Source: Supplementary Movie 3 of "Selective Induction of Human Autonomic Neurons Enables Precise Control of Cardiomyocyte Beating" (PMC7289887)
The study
The authors turn human pluripotent stem cells into neural crest cells and then peripheral neurons, using either their own stepwise autonomic protocol (aNC) or a conventional neural crest protocol (cNC), and compare the neurons obtained.

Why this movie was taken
It tests drug responses of cNC-induced neurons; a companion movie does the same for aNC. Cells are loaded with the calcium indicator fluo-4 and imaged in Ringer's solution. Colours are false colours for fluorescence intensity (apparently blue low, red high), not different markers. Drugs are added during imaging: 100 µM menthol (TRPM8 agonist) and 10 µM capsaicin (TRPV1 agonist), used as sensory neuron agonists, and 40 µM nicotine, which activates nicotinic acetylcholine receptors of autonomic neurons. On-screen text names the drugs; the times of addition are not stated. Single field, 350 s in total, acquired at 2 frames per s; about half of the file's 700 frames look like repeats. Cell line, culture day and movie scale are not stated.

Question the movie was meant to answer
Does calcium fluorescence in these cells change when each drug is added, and if so when and in which cells?

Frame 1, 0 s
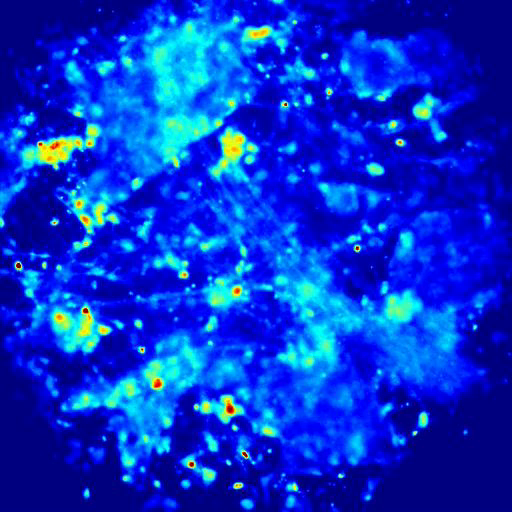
This culture holds peripheral neurons and probably other derivatives of human neural crest made by the conventional protocol. Compact rounded somata sit in small ganglion-like clumps, fine parallel fibres that look like bundled neurites run between some of them, and broad, dimmer sheets are probably flat non-neuronal cells or thicker, out-of-focus layers.

Resting neurons generally hold cytosolic calcium near 100 nM by pumping it out or into the ER. Fluo-4 brightens when calcium enters through channels or leaves the ER. Menthol would open TRPM8 and capsaicin TRPV1, both cation channels of sensory neurons. Nicotine would open nicotinic receptors, the fast synaptic receptors of autonomic ganglia; the resulting depolarization would also recruit voltage-gated calcium channels. Which cells respond to which drug therefore tests for functional receptors, though none is perfectly lineage-specific.

No drug label is on screen, so this is presumably the baseline. Most of the culture has low to moderate signal, with higher signal in several soma clumps and a few near-saturated small spots. Because fluo-4 is not ratiometric, these differences may reflect dye loading or cell thickness as much as calcium; the small, intense spots could be dying cells. One frame cannot show spontaneous activity, so each cell's later change must be judged against its own starting level.

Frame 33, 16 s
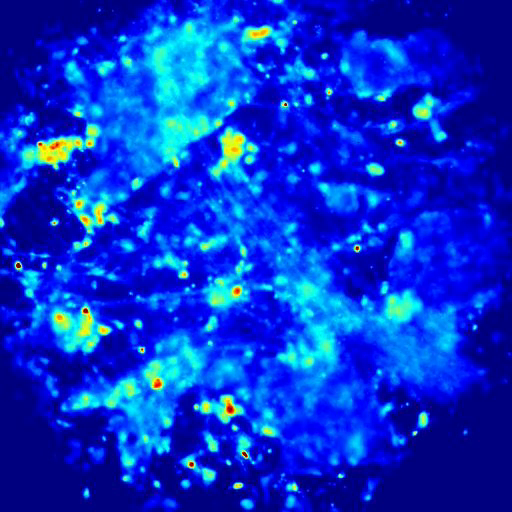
Most of the culture holds its resting calcium steady for these 16 s: the bright soma clumps, the neurite bundles and the broad sheets keep nearly the same fluo-4 signal. No drug label has appeared, so this supports the baseline reading.

The clearest exception is a small cell beside one of the near-saturated spots near the lower margin. It climbs slowly and steadily from the first seconds and is about half as bright again by 16 s. A few small somata elsewhere drift up by less, notably in a group beside the dark gap on the left. With the surrounding cells unchanged, rises confined to such spots point to local calcium increases rather than a change in focus or illumination. They are probably spontaneous, through voltage-gated channels if the cells are firing neurons or through ER release if they are non-neuronal. A gradual ramp lasting many seconds is slower than one burst of firing would usually give, but cannot settle the route.

Some cells may therefore be active without agonist, so a later isolated rise need not be a drug response. The near-saturated spots stay constant, which fits dying cells or trapped dye.

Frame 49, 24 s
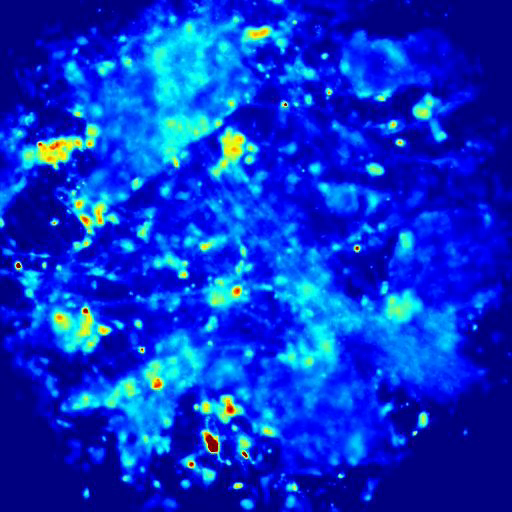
One small cell near the lower margin undergoes a large calcium rise while most of the culture stays at rest. Its fluo-4 signal is moderate until 18 s. By 20 s fine processes running toward the soma clump above begin to show, while the soma has barely changed; the soma then rises by 22 s and saturates by 24 s, with thin processes visible at both ends.

That order fits calcium entering across the membrane, because thin neurites have much surface for little volume and so fill faster than a soma. Repetitive firing that opens voltage-gated channels could do this in a neuron. The seconds-long climb also allows ER release in a process-bearing glial cell, or calcium overload in a damaged cell; recovery would argue against overload.

A few small cells elsewhere may have brightened modestly. With no drug label, and most cells including the neighbouring clump steady, the flare is best treated as spontaneous.

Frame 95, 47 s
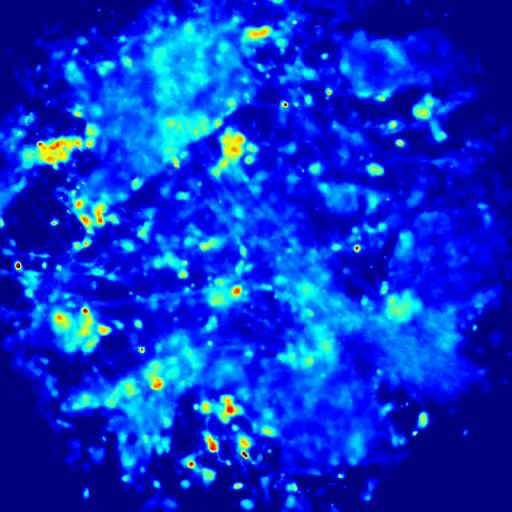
The flaring cell is now clearing its calcium, which weakens the calcium-overload explanation in the last note. The saturated part of its soma is largest at about 28 s and then shrinks steadily, and by 47 s the soma is back within range, though still bright. Its fine processes remain visible while they dim, so sudden dye loss from a ruptured cell is unlikely. A decline over 10 to 15 s or more fits pumping across the membrane and into the ER, probably slowed by mitochondria releasing calcium they took up at the peak. Saturation hides the true peak and when recovery began. This slow time course still does not separate a burst of firing from ER release.

The small cell beside the near-saturated spot meanwhile keeps the slow climb it has shown since the first seconds. Because that climb started well before the flare, it is not a reply to it, and the two cells are probably active independently. In the group of somata beside the dark gap on the left, signal also creeps up through this period. The larger clumps, fibres and sheets hold steady and no drug label is visible, so these events are spontaneous.

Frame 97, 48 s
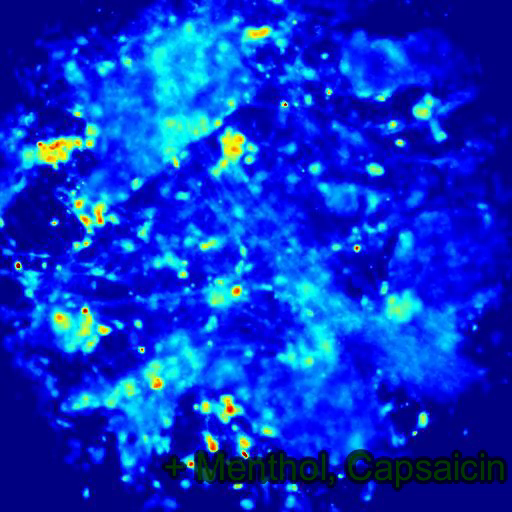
The culture enters the menthol and capsaicin test in essentially its baseline state: over this second the soma clumps, neurite bundles and broad sheets keep the same fluo-4 signal, and the cell that flared earlier dims slightly further as it continues to clear its calcium. The drug label is only just fading in, so the lack of a response says nothing yet about TRPM8 or TRPV1. The drugs must still mix into the bath, and capsaicin must enter the membrane to reach its site on TRPV1, so a delay of seconds would be expected.

The label names both agonists together, so a responding cell could have either channel, and calcium signal alone would not say which. The flaring cell and its raised neighbour near the lower margin start above their own resting levels, making them poor test cells. The label also covers part of that margin, so cells elsewhere will give cleaner evidence.

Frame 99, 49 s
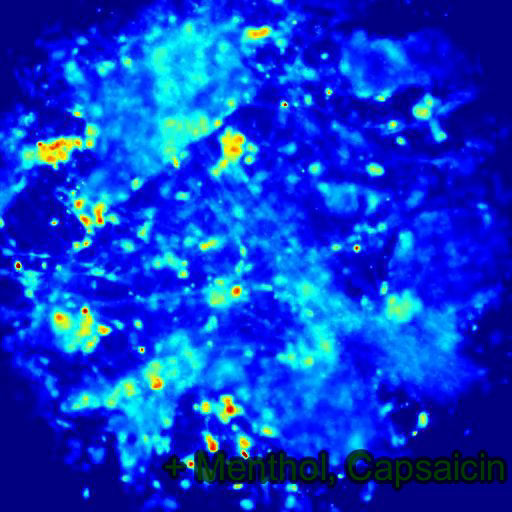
The culture has probably just felt liquid being added, but no cell yet gives its own calcium response to menthol or capsaicin. Within one second fluo-4 signal rises by roughly a tenth across the field, more on the left than on the right. Bright somata, dim sheets and nearly cell-free gaps all gain, and the gain does not scale with how bright the cell was. Calcium entering through TRPM8 or TRPV1 should favour cells that carry the channel, so this shared step is most likely optical, such as stray light or a disturbed liquid surface.

A small rounded cell below the upper-right clump begins to shift toward its neighbour in the same second. Most other somata stay in place, so flow is probably nudging a loosely held cell. The cell that flared earlier and its raised neighbour are not visibly pushed up again.

This does not yet argue against functional TRPM8 or TRPV1. Once agonist reaches these channels they open within about a second or less, but the drugs probably need several seconds to mix across the dish. A real response should appear as particular cells climbing above their surroundings.

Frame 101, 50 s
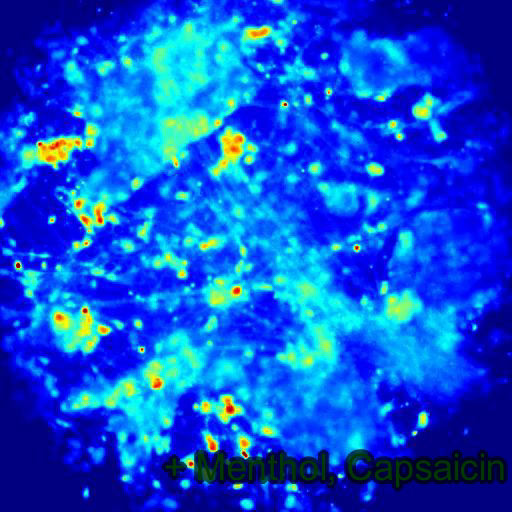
The liquid disturbance is now at full strength, but no cell yet gives a distinct calcium response to menthol or capsaicin. The small, loosely held cell below the upper-right clump completes its shift toward its neighbour, and another small cell far to the left also jumps. Because most somata stay in place, this fits fluid flow nudging poorly attached cells rather than movement of the whole dish.

Fluo-4 signal rises by about a quarter over the last second in somata, neurite-rich areas, broad sheets and dim surroundings. The gain is nearly the same amount in bright and dim places, as added stray or out-of-focus light would give. TRPM8 or TRPV1 opening should instead favour the cells that carry the channel. A weak, widespread calcium rise triggered by flow could be hidden beneath it, but would be expected to spare the nearly empty gaps. A receptor response would need particular cells to climb above this shared shift and stay there.

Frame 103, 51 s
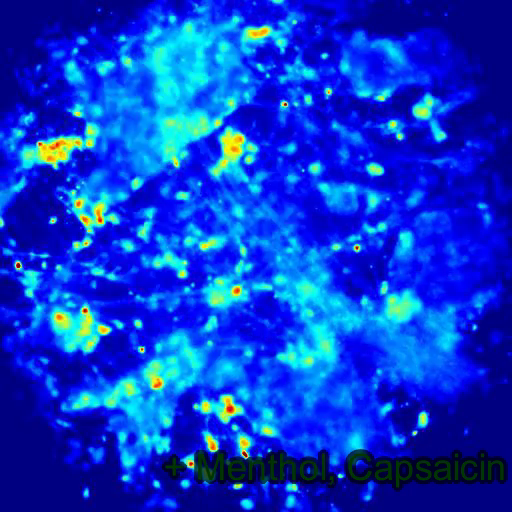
No cell shows a menthol or capsaicin response yet, and most of the last second's shared rise has reversed. The fluo-4 signal falls by about a fifth in soma clumps, neurite-rich areas, broad sheets and dim surroundings together, with no cell climbing against the trend. It returns to about its level at 49 s, still a little above that before the label. The earlier flaring cell needed well over 10 s to clear its calcium, so cells this different are unlikely to have pumped calcium out in step and this quickly. The rise and fall are better explained by a brief optical disturbance as liquid entered, which makes a flow-triggered calcium rise less likely.

The small displaced cell below the upper-right clump stays where it was at 50 s, so whatever moved it was brief. The agonists may still be mixing, so functional TRPM8 or TRPV1 cannot yet be ruled out.

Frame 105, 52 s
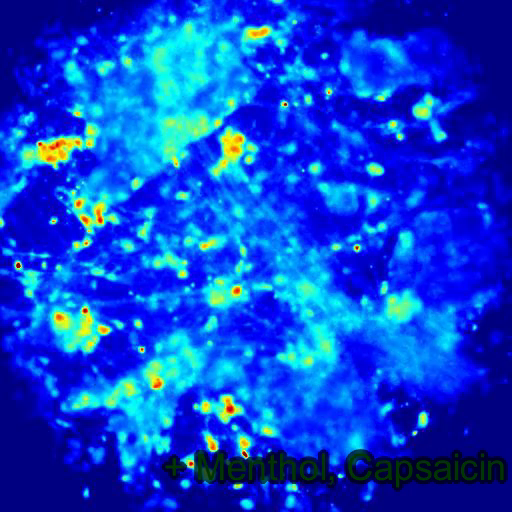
The cells still give no distinct response to menthol or capsaicin. Over this second the fluo-4 signal climbs again in soma clumps, neurite-rich areas and broad sheets, and also in the dark, nearly cell-free gaps. The gain is about three times larger on the left than on the right, but within each area somata and gaps rise by a similar amount and no soma climbs clearly above its neighbours. Calcium entry through TRPM8 or TRPV1 should raise the signal in channel-bearing cells rather than in the spaces between them, so this step is most likely optical, perhaps from a tilted or rippling liquid surface.

The optical disturbance described in the last note is therefore not over. A weak calcium rise spread across many cells could be hidden within it, so only a cell that outpaces its surroundings over several seconds would be convincing. The somata stay in place, suggesting that any flow is now too gentle to move them, though the agonists may still be mixing.

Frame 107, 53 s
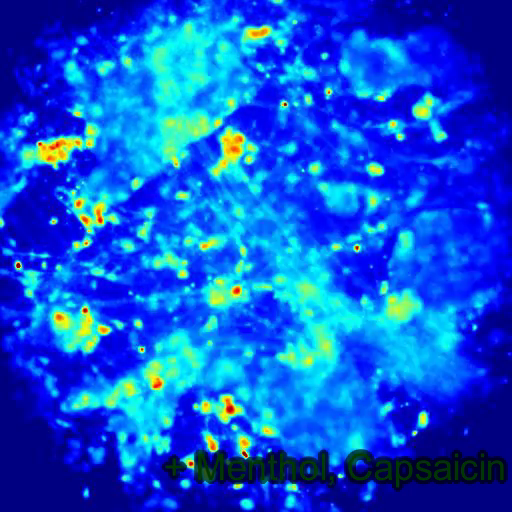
The right half of the culture now gains fluo-4 signal while the left changes little, but this is still not a distinct menthol or capsaicin response. On the right and lower centre, the broad sheets, the upper-right and right-hand clumps and many small somata all brighten together, and so do the dim areas between them. No soma flares as the spontaneously active cell did earlier.

One second ago the larger gain was on the left, so the extra signal has moved across the field, and it again adds about the same amount to bright and dim places. A tilting or rippling liquid surface would do this. Calcium spreading through flat cells as drug reached them is less likely, because the left should then have stayed raised longer and cells should have outpaced the gaps. Menthol is also not a clean test of one channel: in human embryonic stem cells, micromolar menthol acts through both TRPM8 and TRPA1 (PMC11943479). Even a real sheet-wide rise would therefore not identify TRPM8-bearing sensory neurons.

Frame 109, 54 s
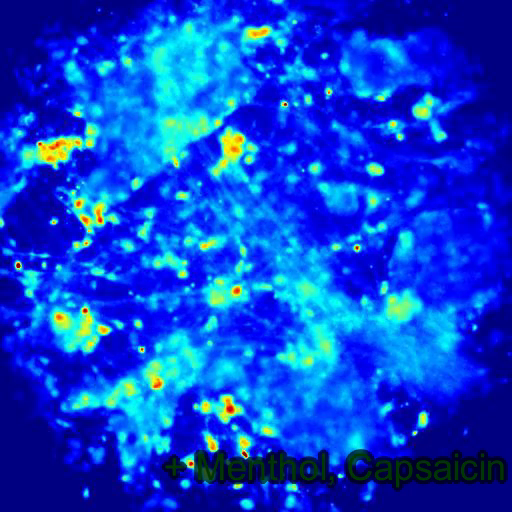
The whole culture loses much of the shared fluo-4 gain within about a second, so that gain was not a menthol or capsaicin response. Soma clumps, broad sheets, isolated somata and the dim spaces between them fade together, on the left as well as on the right. Clearing a real calcium load takes pumps and ER uptake, and the spontaneously flaring cell needed well over 10 s, so such different cells are unlikely to recover in step this fast.

The signal settles somewhat above its level before the label, again by a similar amount in cells and gaps. The handling has therefore left a small optical offset, and each cell must now be judged against its immediate surroundings rather than against its level before the drugs. No soma has yet climbed clearly on its own, but only a few seconds after the label appeared, slow mixing still leaves functional TRPM8 or TRPV1 possible.

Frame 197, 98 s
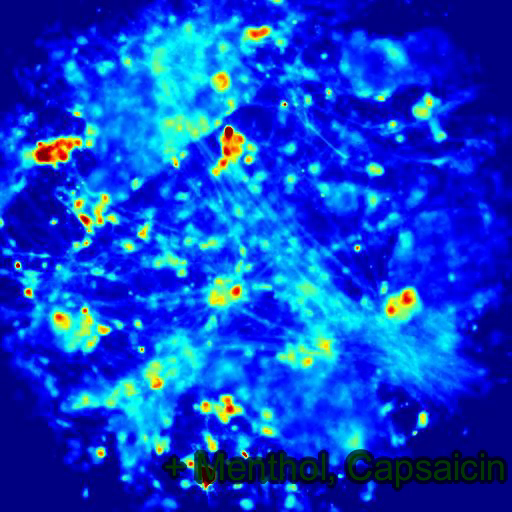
The culture now gives a clustered calcium response that follows menthol and capsaicin by about 8 to 25 s. Several somata and ganglion-like clumps load calcium, and a network of long neurites brightens with them. A soma over the upper sheet and one atop the central clump climb steeply from about 58 to 62 s. The far-left clump follows from 60 s and nears saturation by 68 to 74 s, and one soma of the right-hand clump rises from about 60 to 76 s. Its partner climbs more slowly, until 98 s. Fibres at upper right, along the central bundle and below it gain contrast together from about 58 to 75 s, as expected if active neurons carry calcium along their processes. Static bright spots do not sharpen to match, so focus is a minor contributor.

This is a burst rather than the background: about 17 local rises begin between 50 and 70 s, against about five in the first 50 s. It is still a minority of somata, and most sheets and the lower-left clump barely join in.

The stagger fits drug mixing, differing channel levels or synaptic recruitment of cells lacking the receptors. Entry through TRPV1 or TRPM8 is the likely trigger, but the two cannot be separated. Each drug can also weaken the other's channel (PMC4752590). Some cells only pulse: one small soma on the right rises by 62 s and recovers by 84 s.

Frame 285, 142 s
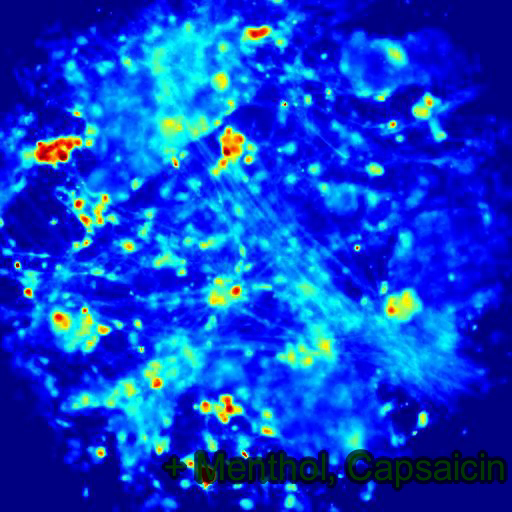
Some cells that loaded calcium after menthol and capsaicin are now clearing it, while others stay loaded. The soma atop the central clump stays saturated until about 120 s, then falls steadily. One soma of the right-hand clump fades while its partner declines only slightly, and the upper-sheet soma and the neurite network also dim. The far-left clump instead remains near saturation. Because neighbours differ, bleaching or focus alone explains this poorly.

No washout is indicated. In sensory neurons, calcium entering through TRPV1 or TRPM8 desensitizes the channel, letting pumps catch up; that could be happening in the recovering cells, but a burst of firing that ends would look similar. Partial recovery argues against fatal calcium overload in these cells. The clump that stays bright could have continuing entry or firing, or slower clearance; saturation hides small changes there.

Meanwhile a small soma at upper right, below and beside the upper-right clump, rises from about 107 s, peaks around 120 to 128 s and then begins to fall. Its signal also fluctuated before the drugs, and it starts about a minute after the label appeared. The rise is therefore probably spontaneous or synaptically driven, though a delayed drug response remains possible.

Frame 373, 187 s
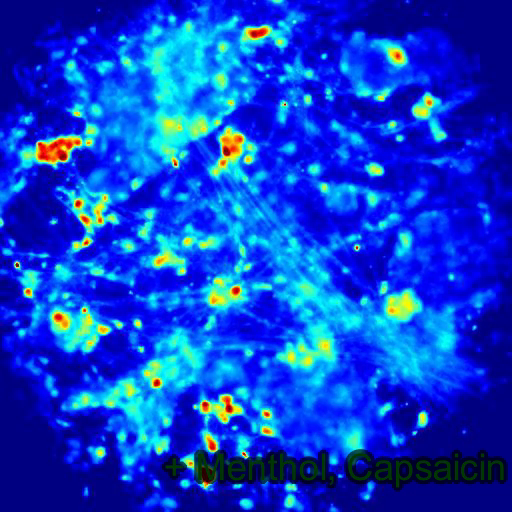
Separate cells now load and clear calcium one at a time, on top of the earlier response to menthol and capsaicin. The late-rising upper-right soma, the remaining raised soma of the right-hand clump and the upper-sheet soma all fade through about 172 s. A thin fibre at upper right fades too, as expected if a neurite is clearing its calcium. The far-left clump stays high.

Meanwhile, other cells load. A soma in the central-left group climbs by about 164 s and holds. One on the rounded structure at upper right, which has been creeping up since about 98 s, steps up by 164 to 172 s and also stays high. An elongated cell by the lower margin then rises from about 174 s, with a thin process toward the clump above. It lies where the pre-drug flare occurred, so it is probably the same cell and intrinsically active.

These onsets come about two minutes after the label, scattered in time and without a new wave of neurite brightening. They therefore look like spontaneous or synaptically driven activity. They differ from the clustered rises of 58 to 76 s, which still stand as the best candidates for TRPM8 or TRPV1 responses. Agonist-raised excitability could contribute to the later ones.

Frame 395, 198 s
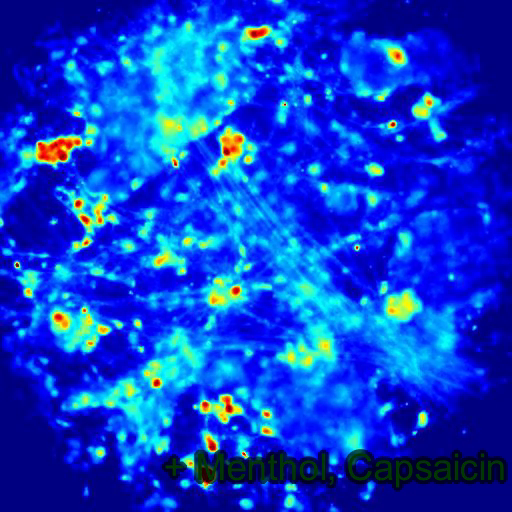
Calcium activity remains asynchronous and confined to single cells. The small soma below and beside the upper-right clump, the same cell that peaked around 120 to 128 s, loads calcium a second time: its fluo-4 signal is moderate at 187 to 189 s, climbs by 190 to 192 s, is near the top of the scale by 194 s and is still high at 198 s. Repeated transients about 70 s apart fit an intrinsically active or synaptically driven cell better than a delayed drug effect. A climb over a few seconds fits a burst of firing that opens voltage-gated channels, though ER release could look the same. The larger somata nearby do not follow, so the rise does not visibly spread to them, and a focus change is unlikely.

A small soma near the left margin dims, and the elongated lower-margin cell stays raised. Most other cells and the broad sheets hold steady.

These onsets come about 140 s after the menthol and capsaicin label, so they are probably spontaneous. Agonist-raised excitability remains possible, but such continuing activity means a later nicotine response must involve many cells in close step to stand out.

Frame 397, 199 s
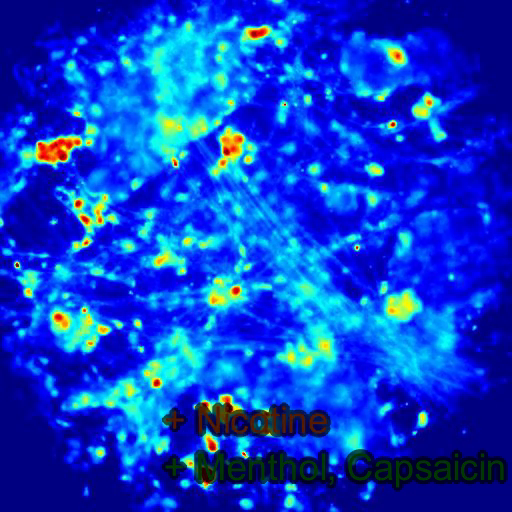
The culture enters the nicotine test with no cell-specific calcium change. Over this second the fluo-4 signal lifts by about a tenth everywhere, in soma clumps, sheets and nearly empty gaps alike. This resembles the first seconds after the earlier drug label and is probably an optical effect of liquid being added. The small soma beside the upper-right clump that loaded calcium in the last note stays high. The nicotine label has only just appeared, so this says nothing yet about nicotinic receptors. These open within milliseconds of binding, so mixing would probably set any delay.

The menthol and capsaicin label remains, which suggests that nicotine is added on top of them. Menthol applied beforehand inhibits human α7 nicotinic receptors with half-block near 33 µM (PMC3720735), so a weak response here would not prove the receptors absent. Cells already near the top of the scale, such as the far-left clump, have little room to show a further rise. The new label also hides part of the lower-margin clump. Moderate, steady somata, including those in the right-hand clump, are the clearest test cells.

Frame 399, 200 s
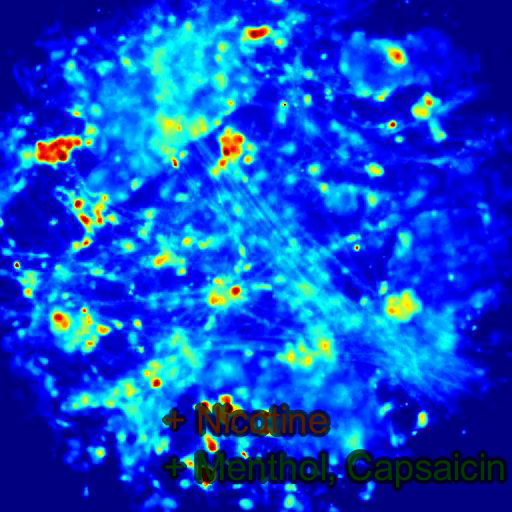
The culture shows no nicotine response one second after the label appeared, although liquid has probably reached the dish. The shared lift in fluo-4 signal is already fading over the upper field while it persists lower down, in cells and gaps alike, so it still looks optical. It is smaller than the disturbance after menthol and capsaicin. The loosely held cell below the upper-right clump has been nudged again, and a small body between the lower-left clump and the centre starts to swing away, which fits flow. Moderate somata, including the right-hand clump, do not climb above their neighbours.

This does not yet argue against nicotinic receptors, because drug in the flowing liquid may need several seconds to mix down to the cells, as the earlier agonists apparently did.

The small soma beside the upper-right clump still holds its high calcium, and thin processes appear to extend from either side of it. That shape fits a neuron, though a process-bearing glial cell remains possible. Its rise began before the nicotine label, so it should not be counted as a response.

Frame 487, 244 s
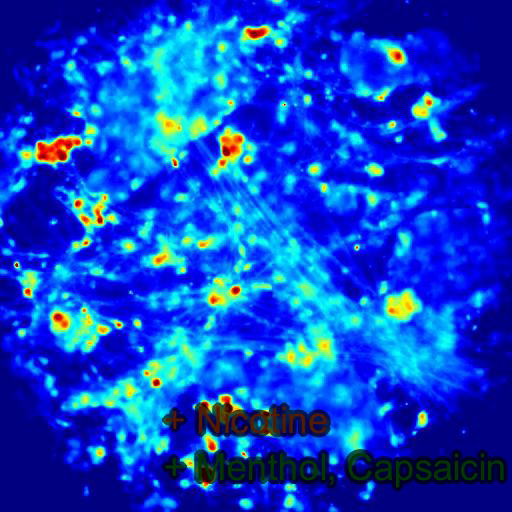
The culture gives no broad, synchronized calcium response to nicotine in the 45 s after its label appeared. New rises begin no more often than in the 50 s before, and the neurite network does not brighten as it did after menthol and capsaicin. A slight broad lift of about 5% develops by 229 s and largely fades by 244 s, but dim surroundings share it. This does not look like a general insensitivity to the order of drugs. In the companion movie of neurons from the autonomic protocol, nicotine given after the same two agonists lights up clumps and their neurites within about 20 s.

A few cells here do load calcium. In a group beside the dark gap on the left, three neighbouring somata rise steeply at 212 to 218 s, stay saturated to 229 s and are recovering by 244 s. Their delay would suit nicotinic entry, voltage-gated channel opening and later desensitization, so they are the best candidate responders. However, they also crept upward before any drug, so firing driven by a shared input is equally plausible. A soma to their lower right peaks by 222 to 229 s, but fluctuated earlier. A small soma beside the lower-left clump brightens only by about 244 s, late for simple mixing.

The small soma beside the upper-right clump clears most of its calcium by 218 s, then rebounds modestly around 226 to 236 s, which fits renewed firing. Few cells therefore show functional nicotinic receptors convincingly, though partial inhibition by menthol could mask some.

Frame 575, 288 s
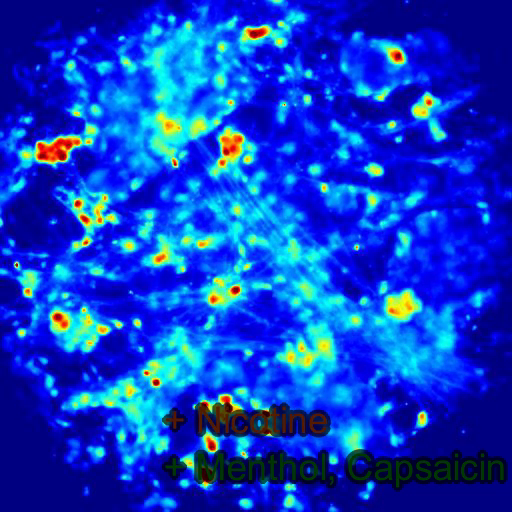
Cells that were raised 45 s after the nicotine label are mostly clearing calcium, and no delayed collective response to nicotine appears. The small soma beside the lower-left clump that was bright at 244 s falls to moderate fluo-4 signal, and the left group that saturated around 222 s returns to about its earlier level. A small soma below the rounded upper-right structure fades gradually. The recoveries differ from cell to cell, as expected if each cell pumps out its own load. The soma beside the upper-right clump merely fluctuates near the level it had at 244 s.

Meanwhile, one small soma in the lower-central clump has been creeping up and is raised by 288 s. The elongated lower-margin cell dims to about 264 s and is then bright again by 288 s. That cell flared before the drugs and has risen repeatedly since, so this supports intrinsic activity. These late, isolated rises do little to support functional nicotinic receptors, although receptor desensitization would now limit any further response. The fibre bundle and sheets dim modestly together with their surroundings, so bleaching or focus is a likely cause.

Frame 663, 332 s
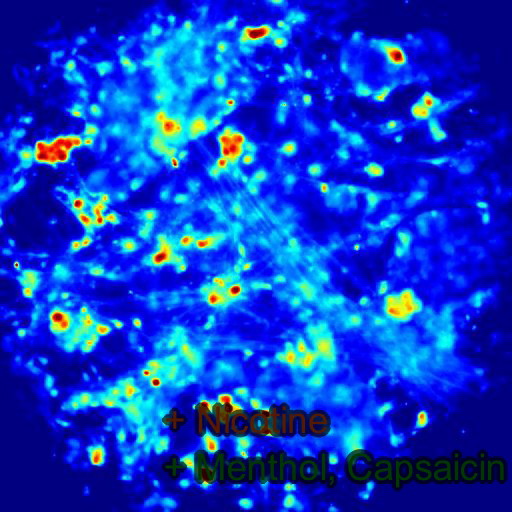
Single cells keep loading and clearing calcium on their own schedules about two minutes after the nicotine label, which fits continuing intrinsic or synaptically driven activity better than a drug response. The small soma below the rounded upper-right structure, probably the one that was fading in the last note, is moderate at 310 s and saturated at 317 s. It has lost most of that rise by 324 s and is back near its earlier level by 332 s. A brief burst of firing could produce this transient, though ER release remains possible. Its clearance is faster than the pre-drug flare's, so recovery speed clearly differs between cells or with calcium load.

A previously dim soma near the lower-left edge shoots up between 317 and 324 s and has only begun to fall by 332 s. Three somata in the central-left area are also active, but out of step: one is highest from 300 to 317 s, one peaks at 324 s and one is still climbing at 332 s. That staggering gives no sign that they are tightly coupled. They are also distinct from the left group that saturated around 222 s, which stays near its earlier level. The elongated lower-margin cell partly recovers. Most clumps, fibres and sheets hold steady, so no delayed collective nicotine response appears.

